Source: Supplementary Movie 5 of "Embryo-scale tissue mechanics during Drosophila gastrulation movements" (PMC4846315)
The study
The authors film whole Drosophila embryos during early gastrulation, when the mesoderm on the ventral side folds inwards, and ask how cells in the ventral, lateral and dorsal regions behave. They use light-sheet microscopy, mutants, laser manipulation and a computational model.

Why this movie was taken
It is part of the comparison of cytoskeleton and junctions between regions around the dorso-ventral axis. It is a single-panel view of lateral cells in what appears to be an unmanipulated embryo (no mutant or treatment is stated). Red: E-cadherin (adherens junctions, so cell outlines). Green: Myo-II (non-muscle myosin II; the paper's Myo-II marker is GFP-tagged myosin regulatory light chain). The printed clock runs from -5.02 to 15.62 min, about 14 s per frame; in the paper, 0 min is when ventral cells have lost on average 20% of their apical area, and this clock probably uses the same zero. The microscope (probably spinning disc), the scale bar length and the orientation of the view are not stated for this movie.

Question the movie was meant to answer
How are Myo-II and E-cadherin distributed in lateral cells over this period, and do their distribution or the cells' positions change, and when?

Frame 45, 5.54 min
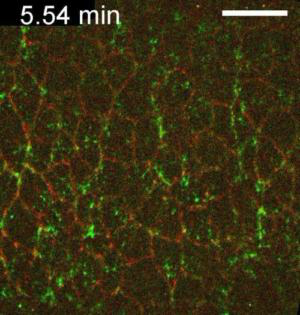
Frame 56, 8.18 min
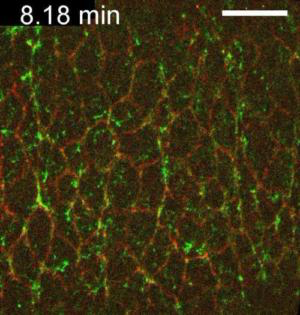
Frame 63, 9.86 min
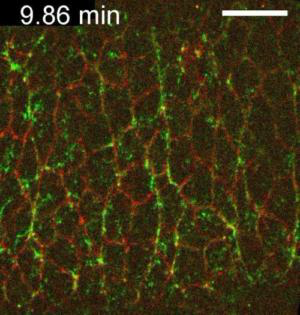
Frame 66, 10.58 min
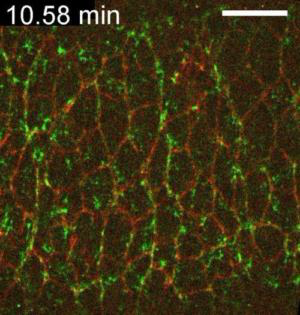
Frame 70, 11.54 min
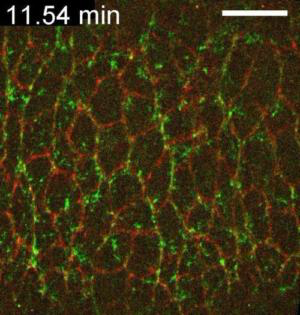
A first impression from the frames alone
Cell movement, stretch and alignment start together; strong Myo-II enrichment per contact comes minutes later. Seen, with values from the notes: movement begins at about 3 min and speeds up after about 5 min; strings of Myo-II align from about 4.1 min; the per-contact bias is slight until about 8.18 min, nearly twofold from about 8.7 min and about twofold from 11 min. Inference: there may be two steps, with external pull lining contacts up and tension or patterning loading them later. Established knowledge quoted in the notes: polarity is almost normal in twist embryos without mesoderm pull, which argues against pull being required. The delay could still mean that pull changes when or how fast polarity appears.

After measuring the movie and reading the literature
Cells line up while myosin bias builds gradually
In one fly embryo, cells on the side move, stretch and line up together as they are drawn towards the belly, and the extra myosin on the lined-up contacts builds gradually over the same minutes, perhaps about a minute behind; the sudden late jump first reported is not established, and the general order of events is already published.

Lateral cells of the fly embryo are drawn towards the ventral furrow while gathering myosin at their contacts. The first reader proposed that movement, stretch and alignment come together and that strong enrichment on aligned contacts arrives minutes later, in a jump near 8.2-8.7 min.

What cannot be tested comes first: there is one embryo, no perturbation and no second myosin movie of lateral cells, so neither cause nor repeatability of the myosin result can be judged.

The first half of the observation is right. Movement starts at about 3 min and accelerates after 5 min. Stretch in one patch of tissue rises from 0.09 to 0.42 (log height over width) by 7.5 min; alignment is half complete at 5.3 min, stretch and speed at about 5.5 min. In Movie 1 both lateral strips gain a little edge alignment with movement, one of them only transiently, while the dorsal strip hardly moves or changes.

The second half is not established. A line filter shows the ratio going from 1.3 to about 2 near 8.9 min and back to 1.56 at 9.6, but it divides by a small number: green on transverse contacts is then near what crosstalk could give. Across all segmented contacts the difference rises gradually. Among 69 tracked contacts, 34 ending along the movement and 18 across it, myosin is equal until 5.3 min, differs by about 5 units at 6-7.5 min and 8-10 from 8.9 min; neither smaller step is significant. The lag is about 1 min, with 1 of 3 intervals excluding zero.

Several measurements disagree. The more ventral patch gives a 4 min lag and the lower half 2 min, but in the upper half the bias comes first. The fixed patch shows some bias already at 3-5 min. Red also shifts slightly towards contacts along the movement in the tracked set. The intervals are probably too narrow.

Fifteen contacts vertical throughout also gain myosin, and transverse ones gain less, so loading is not merely a result of turning. Whether pull, patterning or tension does it is untested.

The source paper plots mean myosin, mean E-cadherin and displacement, and notes stepwise myosin; I found no split by contact direction in Figs 2-3, Supp. Fig. 4 or the passages read. PMC11081494 already reports stretch first and polarity rising from about the start of axis extension, near 8 min on this clock by inference, largely preserved in twist. PMC9672098 instead ties recruitment to strain rate. The movie cannot choose between them. I rate the order of events as already known.

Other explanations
1. Different cells entering the field. Tissue moves about 116 px in a 276 px field between frames 35 and 70. Against: a fixed patch and tracked contacts also show a gradual rise. For: the lag differs by region, from -1.4 to +4.1 min. Likelihood as main cause of the apparent jump 15%.

2. Measurement effects. Green-to-red excess at bright spots is 0.26-0.35 in early frames; green on H contacts after 8 min is about what crosstalk alone could give (inference). Green also tends to sit up to about 8-9 px above red from about 2.5 min, before fast movement, so not a simple velocity effect; its cause is unknown. Red V-H is nearly equal in all segmented contacts but drifts by 7 units in tracked ones. A noisy, small H denominator is the likeliest reason for the ratio step at 8.2-8.9 min: 55%. It is unlikely to make the whole V-H difference.

3. Strain-driven recruitment with almost no delay (PMC9672098). For: the same minutes, and most lag intervals include zero. Against: tracked V-H is still zero at 5.3 min, when alignment is half done. Likelihood as a contributor 40%.

4. A true two-step mechanism. For: line-filter ratio, and the lower half and more ventral patch (lag 1.9 and 4.1 min, intervals above zero). Against: tracked contacts, upper half of field. Likelihood 15%.

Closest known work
Nearest: PMC11081494 (opened). Same tissue, Gap43 plus Myo-II, 4 wild-type and 6 twist embryos in the stretch analysis. DV interfaces stretch from about -10 to +7 min of germband extension (GBE); realignment is strongest from -5 min; apical ectodermal Myo-II appears about -10 min; Myo-II bipolarity starts to rise about GBE start and climbs for 15 min, not significantly different in twist; AP-projected polarity rises about 5 min late in twist. Mesoderm constriction starts about -13 min of GBE there and about -5 min on this clock, so GBE start falls near 8 min here (inference). Left as new: only a per-contact lag of Myo-II behind alignment in tracked contacts, which these data do not establish.

PMC9672098 (opened): recruitment rate proportional to strain rate; anisotropy concomitant with furrow formation; reduced in twist. It argues for feedback, not a delay.

PMC11756375 (opened): interfaces rotating towards vertical gain Myo-II, during GBE.

PMC9940909 (opened): junctional myosin lies 2° from the DV axis before GBE; strong early rise in anisotropy attributed to furrow strain.

PMC4915814 (opened): junctional Myo-II rises from GBE start; bipolarity strong until about 15 min.

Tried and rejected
First displacement search was capped at 8 px per two frames and saturated; redone frame to frame. Line-filter ratio gave a jump near 8.2-8.9 min that was not a significant step in tracked contacts. Channel time offset: the green offset is present before fast movement, so it does not simply follow speed. Cell turnover: a fixed patch keeps the gradual rise. Sigmoid fits for the lag were unstable between regions. Edge order in Movie 1 has low resolution and tests alignment only. Not run: mutants, laser cuts, a second Myo-II embryo, and tracked contacts split by region.

